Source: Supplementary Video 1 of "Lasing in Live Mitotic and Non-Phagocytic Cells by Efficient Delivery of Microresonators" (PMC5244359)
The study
The authues give cultured cells dye-doped polystyrene microspheres (nominal diameter 15 µm) that act as whispering gallery mode lasers ("resonators"). They measure uptake by several cell types, how bead size affects uptake and laser spectrum, and what becomes of the beads over time.

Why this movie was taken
It belongs to the long-term tracking experiments in NIH 3T3 mouse fibroblasts, a proliferating line, seeded sparsely and given lipofectamine-coated resonators to raise uptake. It is label-free DIC in greyscale, a single panel; no fluorescence is shown. The resonators are the round, high-contrast spheres. The followed cell with a single resonator is in the upper right quadrant at the start; a cell with two resonators is also in the field, position not stated. Methods give a 10x objective, one frame every 2 min, and a dish with an imprinted 500 µm grid, probably the straight lines seen. Individual resonators were at times excited with a pulsed 473 nm laser. No clock or scale bar is visible in the frames supplied; total duration is unsure, as many file frames are duplicates.

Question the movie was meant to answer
How do cells carrying one or two resonators behave over a long period, and where are the resonators over that time?

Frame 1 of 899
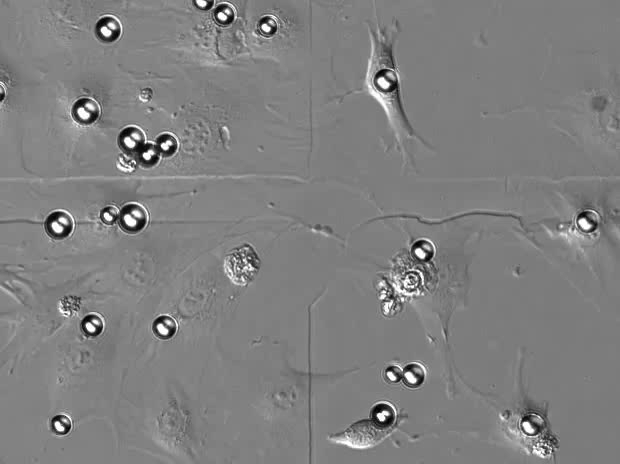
These NIH 3T3 fibroblasts crawl on the dish by pushing out actin-driven protrusions, gripping the substrate through integrin adhesions and pulling in the rear with myosin. They also proliferate, so each must eventually round up and split, sharing its contents between daughters. The experiment adds a solid, indigestible polystyrene sphere, nominally 15 µm and so probably as large as the nucleus or larger. Fibroblasts are not professional phagocytes, but the lipofectamine coat probably helps the beads stick to the negatively charged membrane and be engulfed. The movie can then test whether a cell with such cargo still migrates and divides, and who keeps the bead.

At the start, the followed cell is an interphase fibroblast, stretched into a spindle with tapered processes at both ends and a thin side branch. Its single resonator sits in the thick central body, where the nucleus should also lie, and the cell flanks bulge around it. That fits uptake, though DIC alone cannot exclude a bead resting on top. A teardrop-shaped cell lower down has a bead at its edge, perhaps only attached. Elsewhere very flat cells with faint nuclei spread widely, other beads show no clear host, and granular round bodies are probably dying cells or debris.

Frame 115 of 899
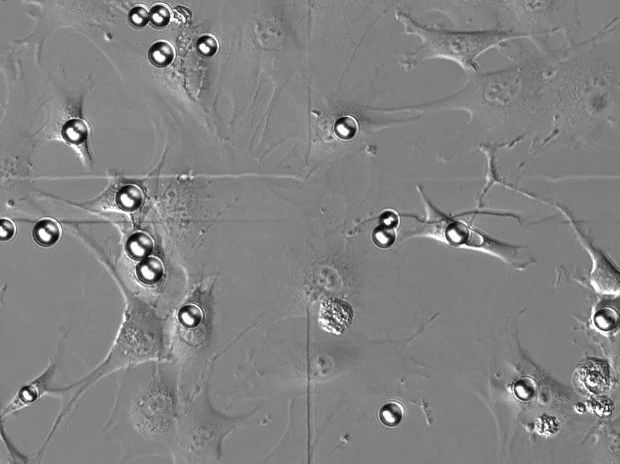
The followed fibroblast goes through mitosis early in this interval, so its cargo does not block division. By frame 19 it has withdrawn its processes and rounded into a smooth sphere with the resonator off-centre inside its outline, which strengthens the case for uptake. Mitotic cells typically round as adhesions loosen and a myosin-tensed cortex stiffens. At frame 27 a cleft separates a bead-free body from one that blebs around the bead; only a neck joins them at 31, and by 35 they are apart. A solid sphere cannot be shared, so the furrow closed beside it. The bead-free daughter respreads faster. The bead-carrying one becomes a small star, crawls past another resonator without exchanging beads and ends as the spindle near the curved scratch.

A neighbour with two resonators also divides and gives one to each daughter. Its sheet contracts onto taut retraction fibres from frame 81 and becomes a dome enclosing both touching beads by 93. At 95 blebs fill a cleft between the parting beads, at 97 a narrow bridge remains, and by 111 each bead sits in its own crawling cell. The cleavage plane therefore passed between the spheres. A second touching pair beside them stays together.

Loose bead pairs also shift position, so movement alone does not prove uptake.

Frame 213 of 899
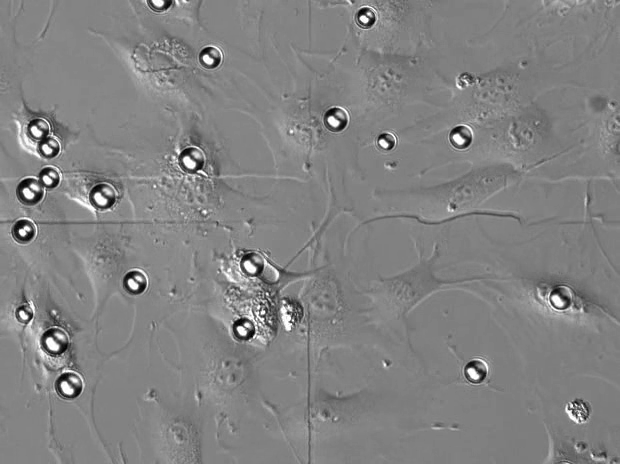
The followed bead-carrying fibroblast now crawls a long way with its resonator always in the cell body, so cargo of this size does not stop migration. It switches between a compact star and a polarised spindle, passes the loose bead pair and crosses to the other half of the field. The same smooth oval compartment stays beside the bead throughout, probably a swollen vacuole, which confirms that one cell is being followed. The bead's fidelity through these shape changes favours internalisation.

A bead-free cell at the end of the scratch divides meanwhile: it contracts from 167 into a compact block at 171, blebs violently at 173 and is two bodies by 175, which respread as angular cells joined by a thin bridge.

The two-bead cell near the far side moves with both resonators touching, until a narrow gap opens between them by 199. It does not round and both beads stay by the same thick body, so slack between them is likelier than division; partial loss or transfer remain possible.

The migrant ends beside another bead-bearing cell, which turns coarsely granular only in the last frames. That suggests stress or early death, perhaps independent of the contact. The loose pair separates as the migrant passes, probably pushed or dragged by cells.

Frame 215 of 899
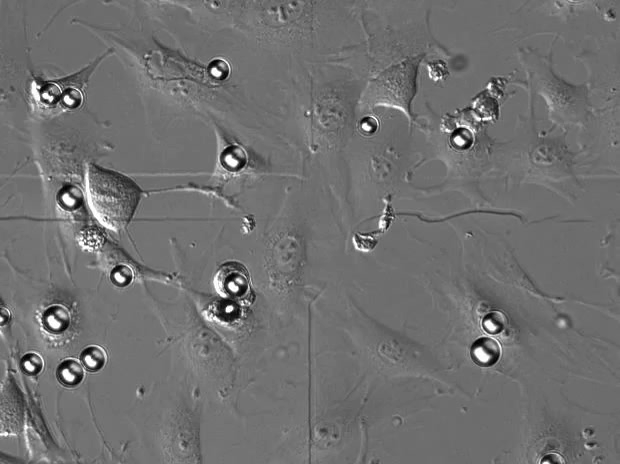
The culture has clearly passed through much more than a few minutes here: nearly every fibroblast has changed shape or place while the grid stays put, so hours of recording are probably missing. Bead identities across this gap are therefore tentative.

Granular or blebbed bodies now lie at more sites. Some are small clumps that look like dead cells, but a chain of blebs beside one resonator could equally be a cell in late cytokinesis, since dividing and dying fibroblasts both bleb. The coarsely granular neighbour of the migrant has gone as a broad cell, leaving a bead capped by debris, which supports the earlier suspicion of dying; the polystyrene outlasts its host. Touching it, a smooth round body encloses a bead of the same size as the migrant's, so this is probably the migrant. Its smooth outline suggests rounding for mitosis, although a dying cell or a vacuole swollen around the bead cannot be excluded in one frame.

Other cells carry on. A compact two-bead cell has moved with both beads together, now pulled into a sharp-cornered triangle. Thick, angular, bead-free fibroblasts have concave edges and thin tails, probably from actomyosin tension and rear retraction.

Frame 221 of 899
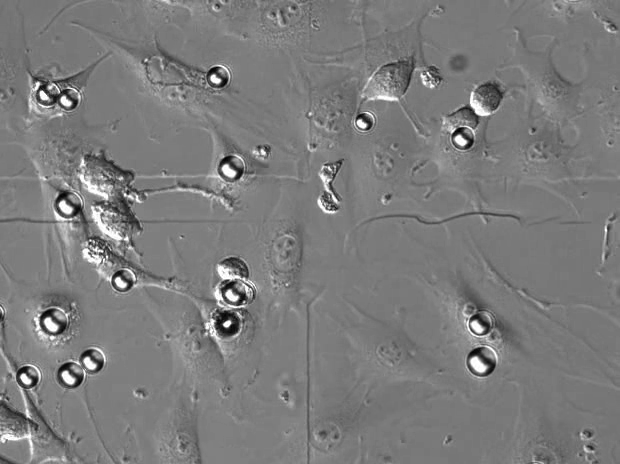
Several fibroblasts are dividing, and at least one seems to pass its resonator to a single daughter. The smooth rounded cell around a bead, probably the tracked migrant because its bead is the same size, holds its shape through frame 219 and then abruptly becomes two bodies, a bead-free dome and a shell tight around the bead. This favours mitosis over death or a swollen vacuole, and would make it the second division of the followed lineage: the actomyosin ring probably closed beside the rigid sphere, leaving it on one side.

The thick, angular bead-free fibroblast first indents along its concave edge, then splits into two similar halves with blebbing surfaces while its long process stays anchored. It probably divided without rounding fully. Blebs commonly form in cytokinesis, when cortical tension drives membrane off the cortex.

The chain of blebs beside another resonator merges by 219 into two smooth bodies, one round and one flattening against the bead, which fits daughters recovering after cytokinesis rather than dead remnants. Another thick cell is becoming more compact, perhaps preparing to divide.

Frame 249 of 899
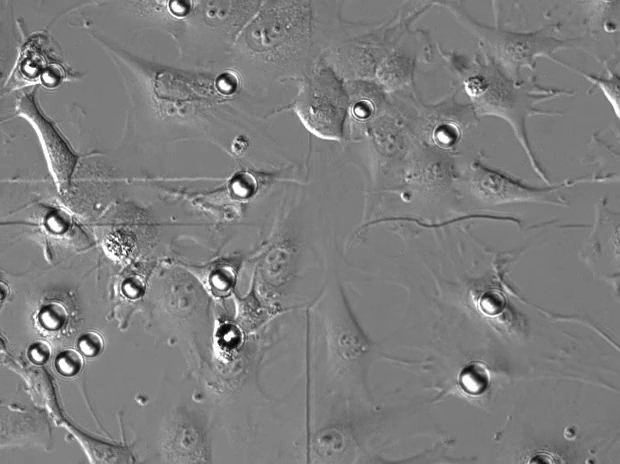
The daughters are rebuilding their adhesions and spreading, which supports mitosis rather than death. The blebbing halves of the angular fibroblast become smooth by frame 226, joined only by a narrow neck, then flatten into thin sheets. The shed blebs probably drew back as cortical tension relaxed and new lamellipodia took over. Their long process is left behind in pieces as the cell body withdraws.

The division that enclosed a resonator follows the same course more slowly: its bead-free daughter stays round until about frame 235, then spreads, while its sister becomes a star around the bead and keeps it. The pair farther across also flattens, and again the bead stays with one side.

The thick cell suspected of preparing to divide does so by frame 226, with blebbing and then two bodies; its small bead stays near one, although crowding later makes ownership uncertain.

The two beads in the opposite half also move apart, probably carried or pulled by their cells. One granular body persists beside a bead host and still looks like dying material.

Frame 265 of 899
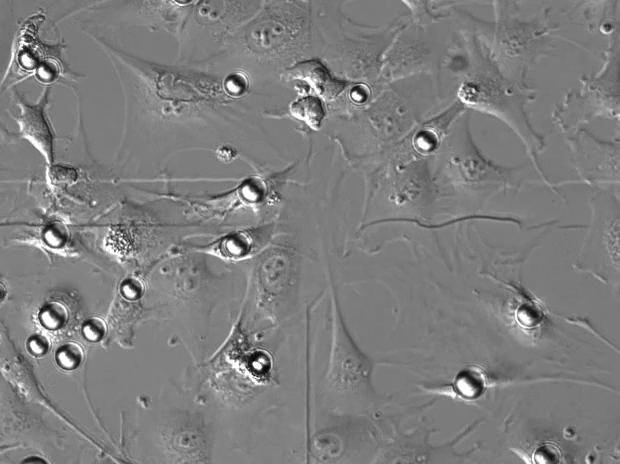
Two more bead-free fibroblasts go through cytokinesis, again without rounding fully. The thick spindle near the two-bead cell pinches to a waist by frame 257, and by frame 260 a thin neck joins two unequal-looking bodies; the larger already sends out pointed processes by frame 265 while the smaller starts to flatten. The thick cell beside the small bead first contracts into a smooth dome, then blebs by frame 260 and becomes two lobes by 265. Its bead stays alongside throughout, so it probably belongs to a neighbour or is only attached.

The bead-bearing daughter draws its star shape into a spindle, the thread to the debris-capped bead is gone by frame 257, and the resonator stays in its body. A small neighbour meanwhile moves onto that debris-capped bead and fans out around it. It may be acquiring a dead cell's resonator, though DIC cannot separate uptake from overlap. Elsewhere, a bead host extends a lamellipodium that reaches a loose bead.

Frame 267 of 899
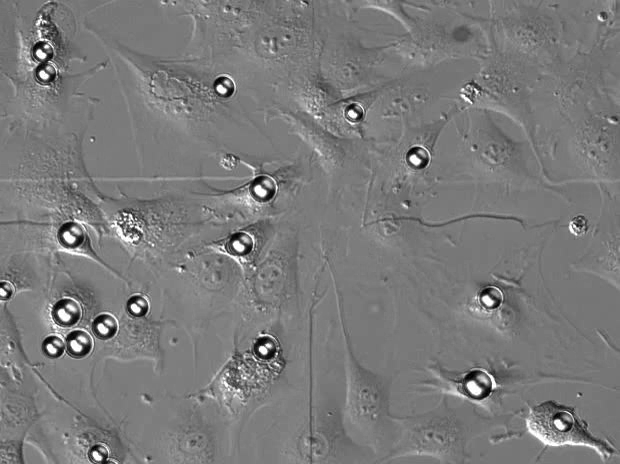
The culture has again moved on by far more than two ordinary frames, probably an hour or more, because both recent divisions have gone from late cytokinesis to spread daughters. The blebbing lobes beside the small bead are gone. Flat, elongated cells occupy their place, and the bead now lies over a thin spindle, so one daughter may own it after all, although a neighbour remains possible. The unequal-looking pair below the two-bead cell has likewise given way to broad, thin sheets, as adhesion and lamellipodia replace cortical tension.

The two-bead cell keeps its resonators in contact while they pivot around each other, as expected if the cytoskeleton repositions them together. A bead host nearby draws its body into a long, tapered process.

The cell on the debris-capped bead is now a broad, coarsely granular body with the bead at its edge. It may have engulfed dead material or be dying itself. In the far corner, a thick, sharply tailed fibroblast comes into view with its bead well inside its outline, favouring uptake.

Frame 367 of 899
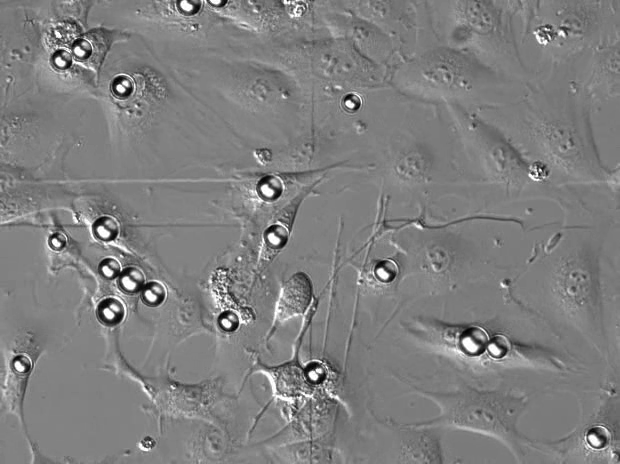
The fibroblasts keep bringing resonators together, and two beads that had parted earlier now become a lasting pair. The smaller one, edged by granular cytoplasm as if carried beside a nucleus, travels about two bead widths while the larger, gripped by a star of taut processes, hardly moves. They touch by frame 285, lie along one axis by 300 and stay together as the cell lengthens into a spindle. Two flat hosts converging, one cell acquiring the other's bead in either direction, or one very thin cell gathering both of its own beads would all fit, because DIC does not show the cell borders here.

Across the field, four beads that looked loosely grouped are drawn together as a thick cell contracts beneath them, trailing long taut fibres by frame 334. By frame 350 it is a smooth, compact body ringed by beads; by 367 it has respread and the beads form a row of three with one apart. Mitosis fits, but no furrow is visible.

Elsewhere, a bead-free fibroblast at the lower margin forms two lobes by frame 300, probably dividing. The granular bead host breaks into clumps, favouring death, and a branched cell later overlies its resonator, perhaps a new host.

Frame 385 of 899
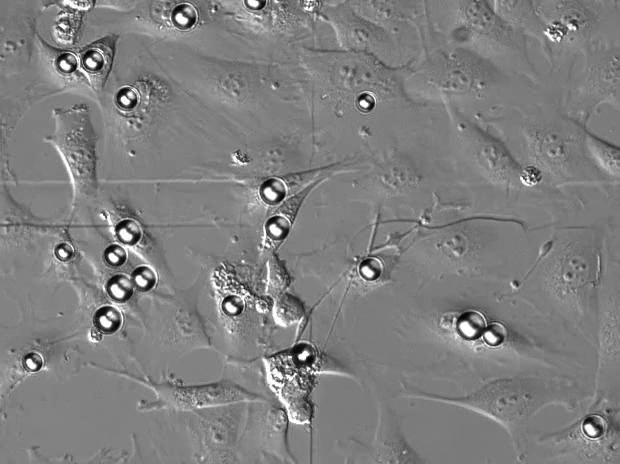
A bead-free fibroblast near the centre runs through a complete division, this time with classic rounding. It draws its tapered body into a smooth sphere by frame 371, and by 375 has become blebbing bodies, so cleavage began between 373 and 375. The lobes smooth by 382, and by 385 the upper daughter is already lengthening. This sequence again identifies blebbing as late cytokinesis rather than death.

Beneath the adjoining branched bead host, a second smooth round body appears by 377 and turns lobed by 385. It may be another mitosis, but overlap with the granular host leaves dying or blebbing possible; the bead stays at its upper edge.

The four-bead group repacks from a row of three into a bent cluster without dispersing, probably as the underlying cell remodels. Beside it, a bead-free fibroblast becomes polarised, with a broad front and narrow tail. The elongated cell across the field keeps its two resonators together while its thick body flattens, as expected if both beads now have one owner.

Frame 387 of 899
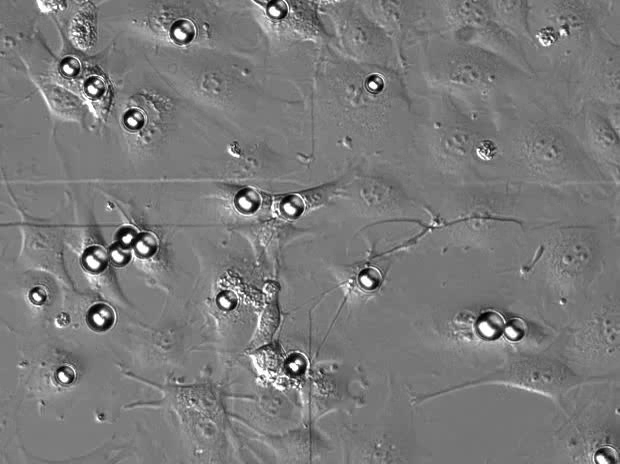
The recording has probably skipped an hour or more again, because fibroblasts across the dish have changed shape while the grid stays fixed. The recently divided cell near the centre appears to have completed its exit from mitosis: its lobes are gone, replaced by a slender spindle beside the granular bead host and a thinner, branched cell above. These are probably the daughters, rebuilding adhesions as cortical tension falls, though the gap leaves that lineage tentative.

Below them, the lobed body under the branched bead host has also gone. Flat cells with visible nuclei now lie there, which would fit a second division, but granular clumps persist around the bead, so death of another cell remains likely.

The bead group has been gathered into a touching chain of four, probably by cells contracting or crawling beneath it. The two central resonators have swung from lying one above the other to side by side near a junction of processes. Their slightly different sizes keep them distinguishable across the gap: the smaller is probably still the followed lineage's bead, the larger its neighbour's. The two-bead spindle across the field still carries both. The thick, polarised fibroblast is no longer recognisable, having probably flattened or moved.

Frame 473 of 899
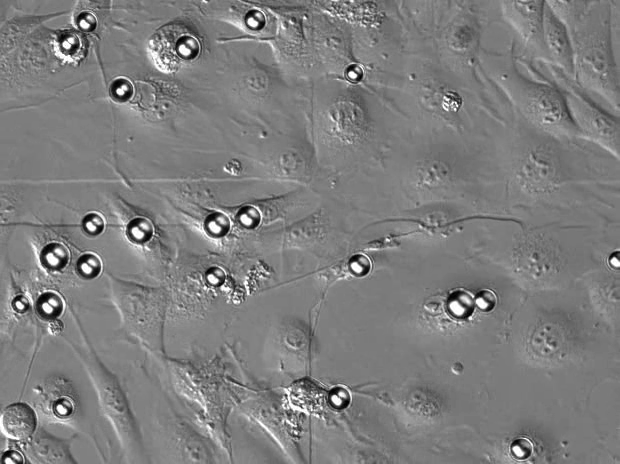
The crowded fibroblasts now pull their shared bead groups apart, so a touching chain evidently does not mean a single owner. By frame 401 the chain of four has split into two pairs. One pair overlaps almost completely until frame 416, as if a thick, contracted cell had stacked one sphere over the other. As that body flattens, these beads slide off each other and separate by frame 444; the other pair parts by 459. The two central resonators do the reverse, moving apart and then back together along a spindle, so one stretching host remains possible.

Around the granular bead host, the debris gathers, then breaks into clumps, while a broad sheet with a nucleus spreads under the bead, probably a living cell carrying it.

At the far corner, a compact body holding two beads is smooth-edged near frame 431, then coarsely granular from about 441 to 473, and one resonator ends up outside it. Dying is likely, but a rounded cell that blebs and sheds or shares a bead would look similar. A smooth, bead-free cell has just rounded at the near margin, probably for mitosis, and the two-bead spindle across the field still keeps its pair together.

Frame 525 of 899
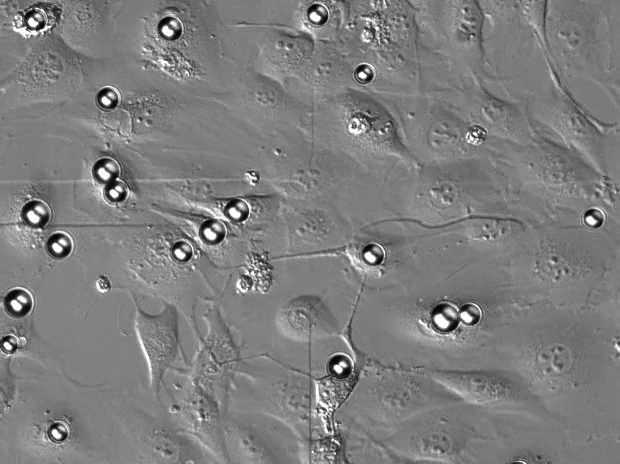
Living fibroblasts are now leaving dead material behind and taking their beads with them. The bead beside the granular clumps moves steadily away with a flat cell whose nucleus shows next to it, while the clumps stay put. This strengthens the earlier guess that a living host carries it.

The smooth cell that had rounded at the near margin divides: it pinches into two lobes at frame 479, blebs vigorously at 481, and is two smooth bodies at 483 that then flatten. A neighbour's resonator next to them is merely nudged. The granular body at the far corner stretches out again around its bead, which weakens the earlier reading of death.

Two beads brought together by frame 482 overlap, are nearly fully stacked by about 505, then sit side by side again, so cells contracting beneath them probably lifted one over the other.

A swelling appears beneath a bead host near the scratch by frame 499 and travels down a thin process to the granular, branched host's bead, perhaps a packet of cytoplasm or a small cell. Nearby, a thin sheet pulls in its edges, then contracts quickly into a thick, concave-sided cell after 516, a shape that preceded division earlier. The two-bead cell across the field keeps its pair.

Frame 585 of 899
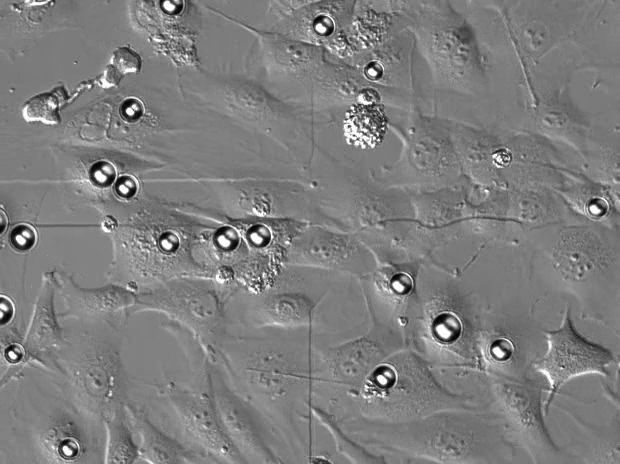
A fibroblast holding two resonators divides and gives one to each daughter. Its flat sheet contracts by frame 545 into a thick lens on taut retraction fibres, with both beads inside its outline, which favours one owner. It stays smooth to 553, then blebs vigorously at 555 as the beads part; at 561 only a thin connection lies between two bodies, each with its own bead, and they are still separate and flattening at 585. The furrow therefore closed between the spheres, as in the earlier two-bead division. Sharing depends on where beads lie relative to the cleavage plane.

The concave-sided cell rounds by 535, blebs and respreads as two bodies, supporting the predicted division. A thin cell across the field also contracts, blebs at 547 and becomes two bodies by 551, one against a neighbour's bead; a bead-free sphere at 575 splits by 581 and its two bodies are joined by a blebbed bridge at 585.

One cell near the top, long carrying granular inclusions, instead collapses after 579 into a coarsely granular ball, probably apoptotic. The branched host's resonator now lies over a flat, nucleated cell, with few clumps left.

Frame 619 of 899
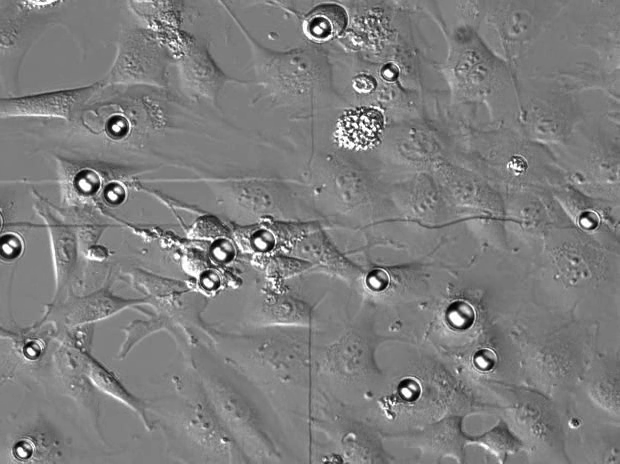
A fibroblast carrying one resonator goes through division, and the bead ends up beside one of the two resulting bodies. Its broad sheet contracts by frame 596 into a thick dome anchored by taut retraction fibres, with the bead off-centre inside its outline, which favours uptake. The dome stays smooth through 608, blebs violently by 613, and by 619 is two smooth bodies, with blebs strung along one fibre. Blebbing that resolves this fast fits cytokinesis, with cortical tension tearing membrane off the cortex, better than death. A neighbour's resonator is now wedged between the bodies, so ownership needs the respread stage to confirm.

Another bead host, near the top, retracts and rounds around its resonator by 613–619, probably entering mitosis. Two bead-free cells divide. A star-shaped one with concave sides has split by 597 into bodies joined by a blebbed strand and is nearly flat by 601. One at the lower margin compacts by 601, becomes two bodies on a neck by 613 and respreads, while the earlier blebbed-bridge pair has flattened by 591. By contrast, the collapsed granular ball neither divides nor respreads, supporting apoptosis.

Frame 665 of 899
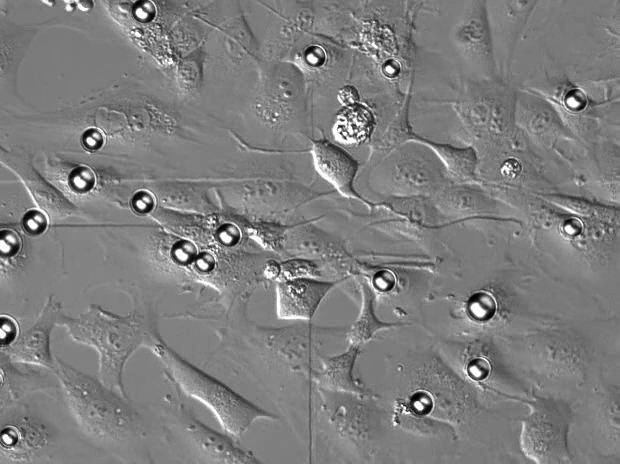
Bead-bearing fibroblasts keep dividing, and this time it is probably the followed lineage, in its third division. The host of the smaller central resonator rounds into a smooth sphere around it by frame 633, and the bead sits to one side by 641. At 645 the bead-bearing half and a bead-free body blebbing beside it are already distinct, so cleavage began between those frames and the furrow closed beside the sphere. Both have respread by 665. The bead's size and path link it back to the second division, though the recording gaps leave some doubt.

The host near the top that was rounding around its bead blebs by 627 and is flat by 634, which supports mitosis, but only its bead-bearing part is clearly traceable. The earlier pair with wedged beads respreads until the two beads touch, leaving ownership unresolved.

Two bead-free cells, one beside the granular ball and one below a bead host, contract, become paired bodies by 645 and 655, then respread. A square, concave-sided cell contracts only after 659, perhaps preparing to follow. The branched cell in the gap fills the spaces between its fingers with lamellipodia, spreading into open substrate. The granular ball only compacts, still favouring death.

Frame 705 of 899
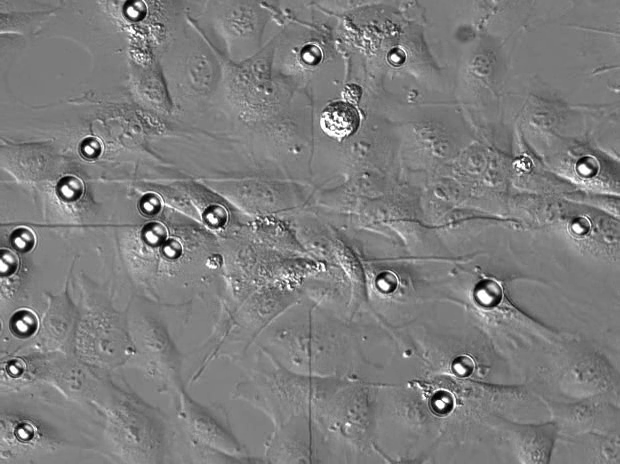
Four bead-free fibroblasts divide almost together, and their daughters spread into a nearly continuous sheet. By frame 673 the square, concave-sided cell is two rounded bodies, confirming the suspected division; the thick spindle at the lower margin pinches in two while its long process stays anchored. The cell under the granular ball and one near the far lower corner also become paired bodies. All are flattening by 685 and thin by 705, so cleavage is quick and respreading slower as adhesions rebuild.

A fifth cell, at the far edge, rounds by 675, blebs violently at 679 and respreads, which fits cytokinesis, although part of it lies out of view. As its edge spreads, a resonator held by taut strands on a flat neighbour slides onto it between 679 and 683 and then stays there. The new daughter may have caught and pulled the bead, or its own host may have withdrawn across it; a change of host is possible but not shown.

A cell near the small bead at the top contracts by 685, forms a smooth dome at 692, blebs at 695 and respreads by 705. The bead stays beside it, but ownership of bead and daughters is unresolved.

The granular ball now has a smooth, clear rim and never respreads, perhaps late apoptotic swelling.

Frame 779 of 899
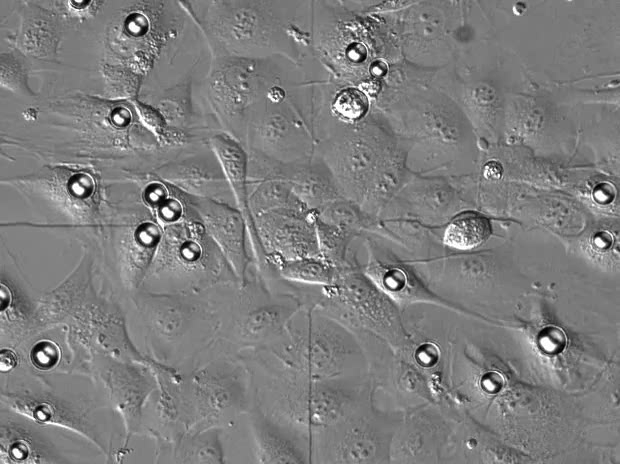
Living fibroblasts keep changing which resonators lie together, so contact between beads is a poor sign of shared ownership. The touching pair that was travelling together parts by frame 767, while the bead at the end of the adjacent spindle is drawn against a different neighbour. Across the field, two beads meet by 717 and separate by 754. Debris follows one of them, suggesting that their hosts converged and then crawled apart. The largest resonator steadily moves away with its host, so sustained transport continues.

Bead-free cells still divide: one near the top contracts into a concave lens by 754, is two rounded bodies at 767 and is already flattening by 779. Another contracts from a broad sheet into a smooth dome on taut processes by 779, probably approaching mitosis. Near the centre, a cell briefly puckers at 730 and respreads by 742; division is possible, but unresolved.

The granular ball never respreads, still favouring death, as the two nearby beads move toward it.

